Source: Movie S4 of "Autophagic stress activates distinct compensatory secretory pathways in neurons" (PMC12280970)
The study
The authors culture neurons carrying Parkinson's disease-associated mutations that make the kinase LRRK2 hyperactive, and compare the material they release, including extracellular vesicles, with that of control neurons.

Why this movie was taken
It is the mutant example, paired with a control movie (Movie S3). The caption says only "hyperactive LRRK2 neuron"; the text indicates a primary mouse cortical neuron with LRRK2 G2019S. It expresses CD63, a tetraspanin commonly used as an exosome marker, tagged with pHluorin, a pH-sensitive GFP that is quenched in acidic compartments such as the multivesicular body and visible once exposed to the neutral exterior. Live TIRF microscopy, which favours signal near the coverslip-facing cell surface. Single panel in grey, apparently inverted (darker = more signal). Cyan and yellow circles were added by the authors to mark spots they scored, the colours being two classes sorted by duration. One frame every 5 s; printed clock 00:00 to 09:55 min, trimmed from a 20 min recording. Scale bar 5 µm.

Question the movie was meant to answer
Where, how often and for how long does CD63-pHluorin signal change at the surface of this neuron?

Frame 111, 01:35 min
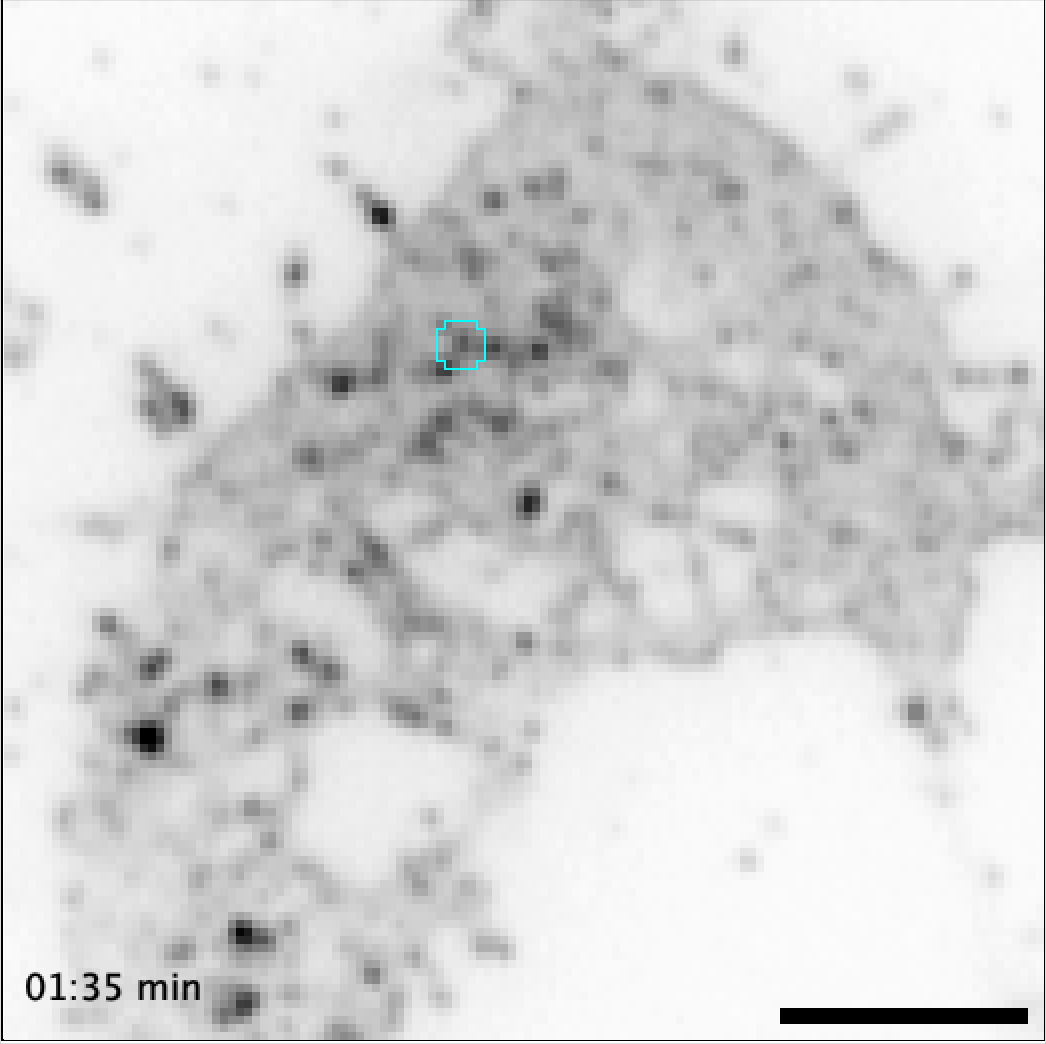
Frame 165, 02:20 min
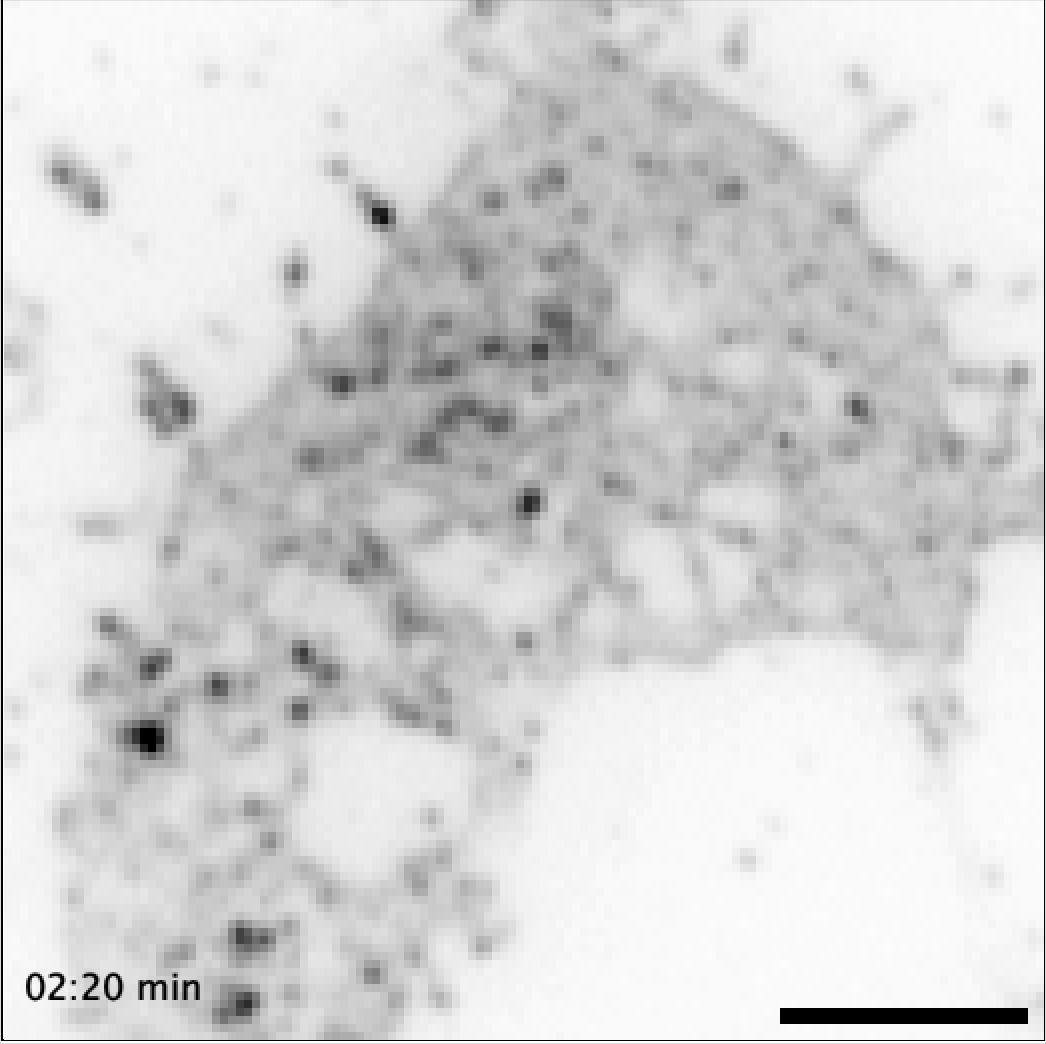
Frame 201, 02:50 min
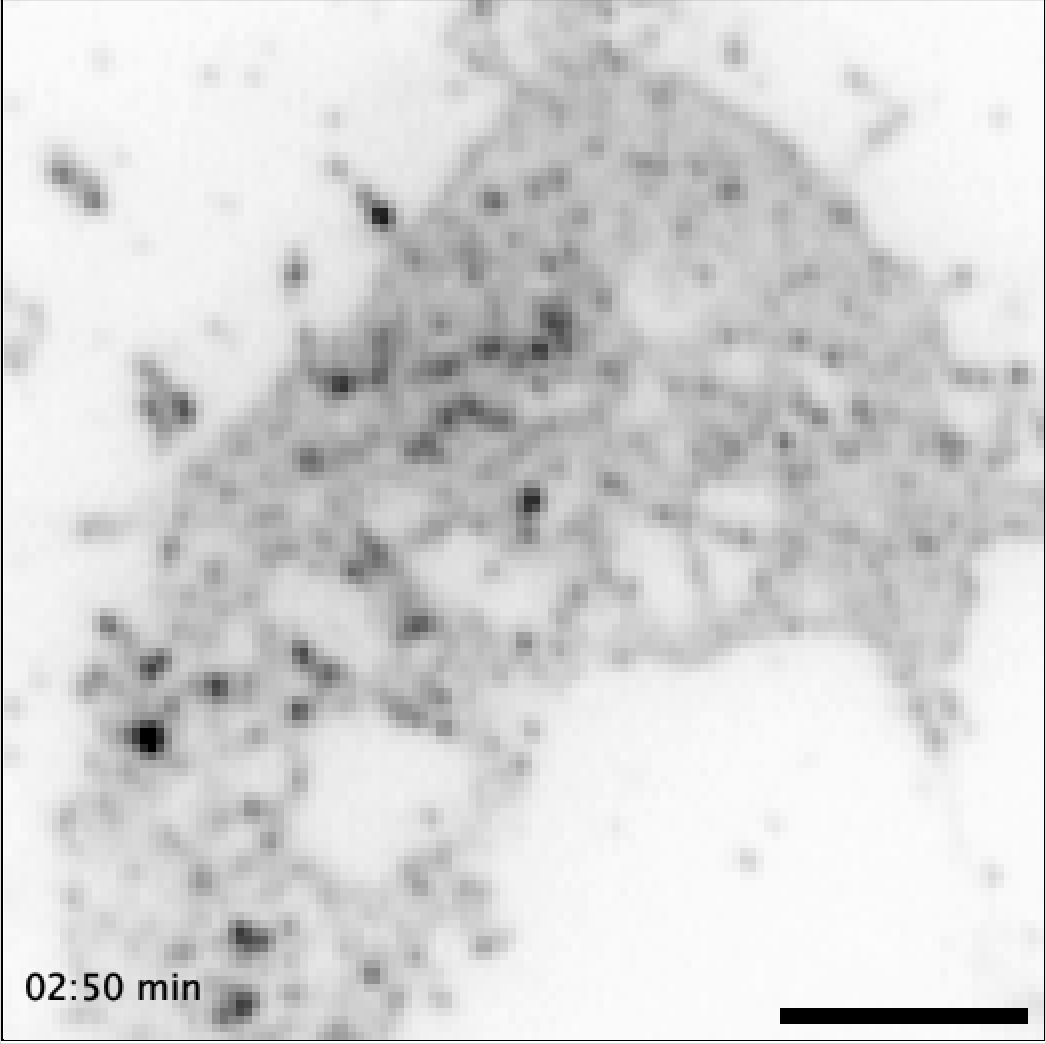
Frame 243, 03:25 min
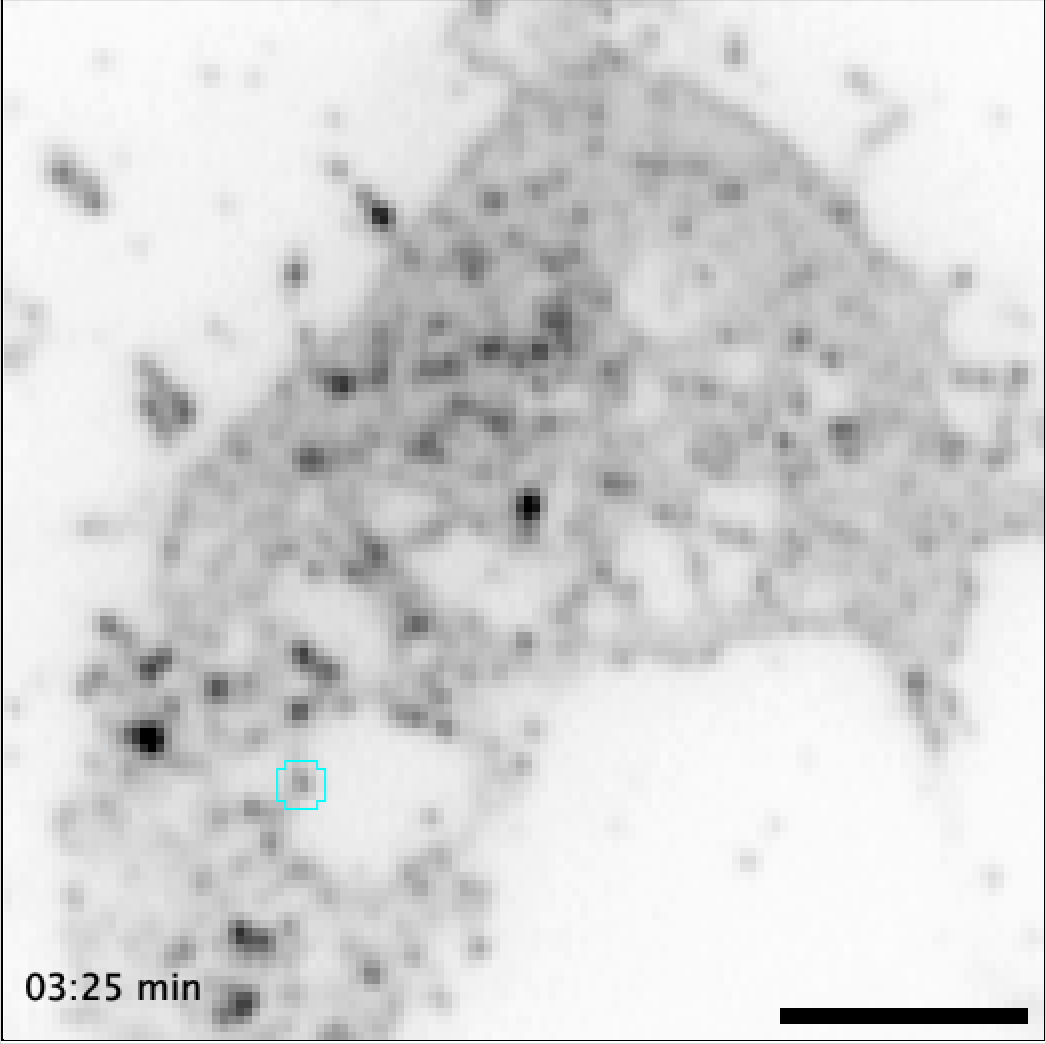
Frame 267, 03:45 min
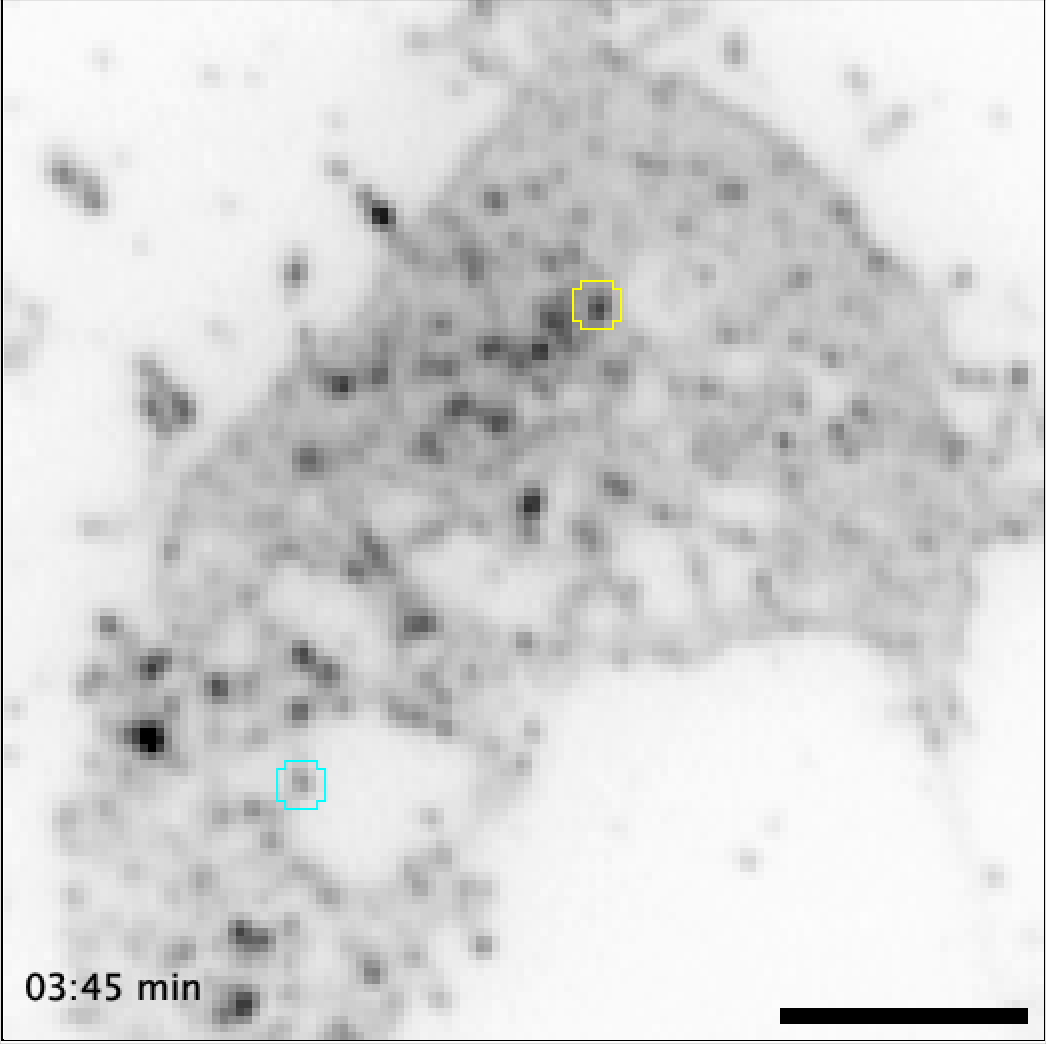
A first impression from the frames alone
Two sites scored as single short events switch on again at the same place, with similar brightness, minutes later. Seen in the frames: the first site lights from 01:25 to 01:35, then returns unmarked at 07:25, 07:45 and 09:35, within about 0.1 µm of the original spot. The lower-lobe site runs from 03:20 to 05:00, then returns at 09:40 with similar brightness and is still on at the end. Established: CD63-pHluorin turns on when a lumen neutralises, and a fully fused MVB should not be available to fuse again with the same content. Inference: one tethered compartment may open, reseal and reacidify repeatedly, or move in and out of the TIRF field. A fixed fusion site used by successive MVBs is the other possibility. If a compartment is reused, counting bursts overcounts exosome release, which bears on any LRRK2 comparison.

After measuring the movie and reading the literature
Exosome-marker flashes recur at the same spots
In one mutant neuron, two of five spots scored as single exosome-release flashes went dark and lit again later at the same place with broadly similar brightness; whether one compartment reopened there is untested.

What the movie cannot test comes first. It has no red tag, acid pulse or bafilomycin, so a change of pH cannot be told from movement in depth, and at five seconds per frame a fast arrival could be missed. It is one neuron.

CD63-pHluorin is dark in an acid lumen and bright when the lumen becomes neutral, so a flash at the surface is normally read as one multivesicular body releasing exosomes. A fully fused body should not flash again. Here, two of five scored sites clearly do.

The first lights at 01:25-01:35, then unmarked at 07:25, 07:45-07:50 and 09:35, within 0.07 µm, with amplitudes of 76, 58, 69 and 66. The second is on from 03:20 to 05:00 and again from 09:40 to the end, within 0.015 µm, at 39 and then 32. An unmarked third site behaves alike. Of the remaining scored sites, two flash once and one returns ambiguously, in a region where 43% of shifted positions also return.

Across all five scored sites, three return against 0.98 expected, P = 0.03. Across the cell, 6 of 34 strict events recur against 0.26, but that is three site pairs, one contaminated by a neighbour. Frame brightness and sharpness are ordinary at the onsets. Paired brightness is alike at the three clean sites (p = 0.01), though chosen afterwards; the looser event set shows no such likeness and the ambiguous site halves in brightness. In the control, one of two cyan sites also flashes weakly before its event, and strict events are few, so nothing follows about LRRK2.

The best reading, at 45%, is one surface-held compartment that closes, reacidifies and reopens. Its timing, place and the lack of a vanishing neighbour at onset fit. Depth movement, a reused site and pausing mobile puncta remain open.

In the text, methods and Figs. 5, S4 and S5 that I examined, the source paper treats bursts as single events and does not mention repeats. Site 1's returns are too short for its scoring rule, so over-counting is possible but not shown.

The principle is known: in cultured neurons, 12-19% of persistent receptor-endosome events are followed by another at the same place, with two-colour and bafilomycin evidence for pore closure and reopening. What is left is the pattern with an exosome marker, over dark gaps of one to six minutes. A doubly tagged CD63 imaged faster would settle the mechanism.

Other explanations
(a) A tethered, partly neutral CD63 compartment moving in and out of the TIRF field, 25%. For: pHluorin and TIRF cannot separate depth from pH; many puncta are permanently visible. Against: abrupt steps and the flat plateau at S2.
(b) A fixed site used by successive compartments, 15%. For: same place; 850,397 varies about two-fold in brightness. Against: paired brightness at three sites; PMC5839777 saw no preferred fusion sites in HeLa.
(c) Mobile puncta or tubules pausing at one node, 12%. For: S1's crowded setting, the strand at S2, neighbour loss at 98,43, frequent returns around 850,397 (43% of shifted positions). Against: no visible lateral source at S1, S2 or 42,100 onset.
(d) Chance or artefact, 3%. Against: shifted-position tests (P = 0.03 for five sites; 6/34 against 0.26) and frame checks.

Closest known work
PMC4217495 (passages opened) is nearest: in cultured neurons, 12-19% of persistent pHluorin-receptor events (TfR, GluR1, B2AR) were followed by a second at the same place with similar intensity; a red tag and bafilomycin support closure, reacidification and reopening. Same: neurons, TIRF, pHluorin, same-site repeats. Differs: receptor endosomes, not CD63; 60-90 s sessions, against dark gaps here of about 1 to 6 min; there, signal rarely reached background. Left as new: the pattern with CD63-pHluorin, in one cell, without mechanism.
PMC5839777 (opened): CD63-pHluorin bursts average 107 s, ILVs externalised in >95%, no preferred fusion sites; no repeats in passages read.
PMC6080937 (passages): MVBs stay fused >10 min after ionomycin; no close-reopen cycle in passages read.
PMC7080514 (passages): neuronal CD63-pHluorin; notes that pH rise without fusion could mimic release.
PMC7190671, PMC11605659 (passages): nothing on repeats in the passages returned.
PMC4169479 (abstract only): transient fusion of Weibel-Palade bodies.

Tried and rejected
Looser detection: high recurrence, but mixes in flickering permanent puncta; its amplitude comparison failed (nan) at three thresholds and was not significant at the fourth. 98,43 dropped: a neighbour darkens as it brightens. 850,397 not counted as clean: a mobile punctum crosses it, brightness halves, and 43% of shifted positions also return. The strict detector misses S2's pair. Genotype difference: not claimed; the control has few events and one weak recurrence. Over-counting by the authors: not shown. Global drift correction overcorrects locally in y.

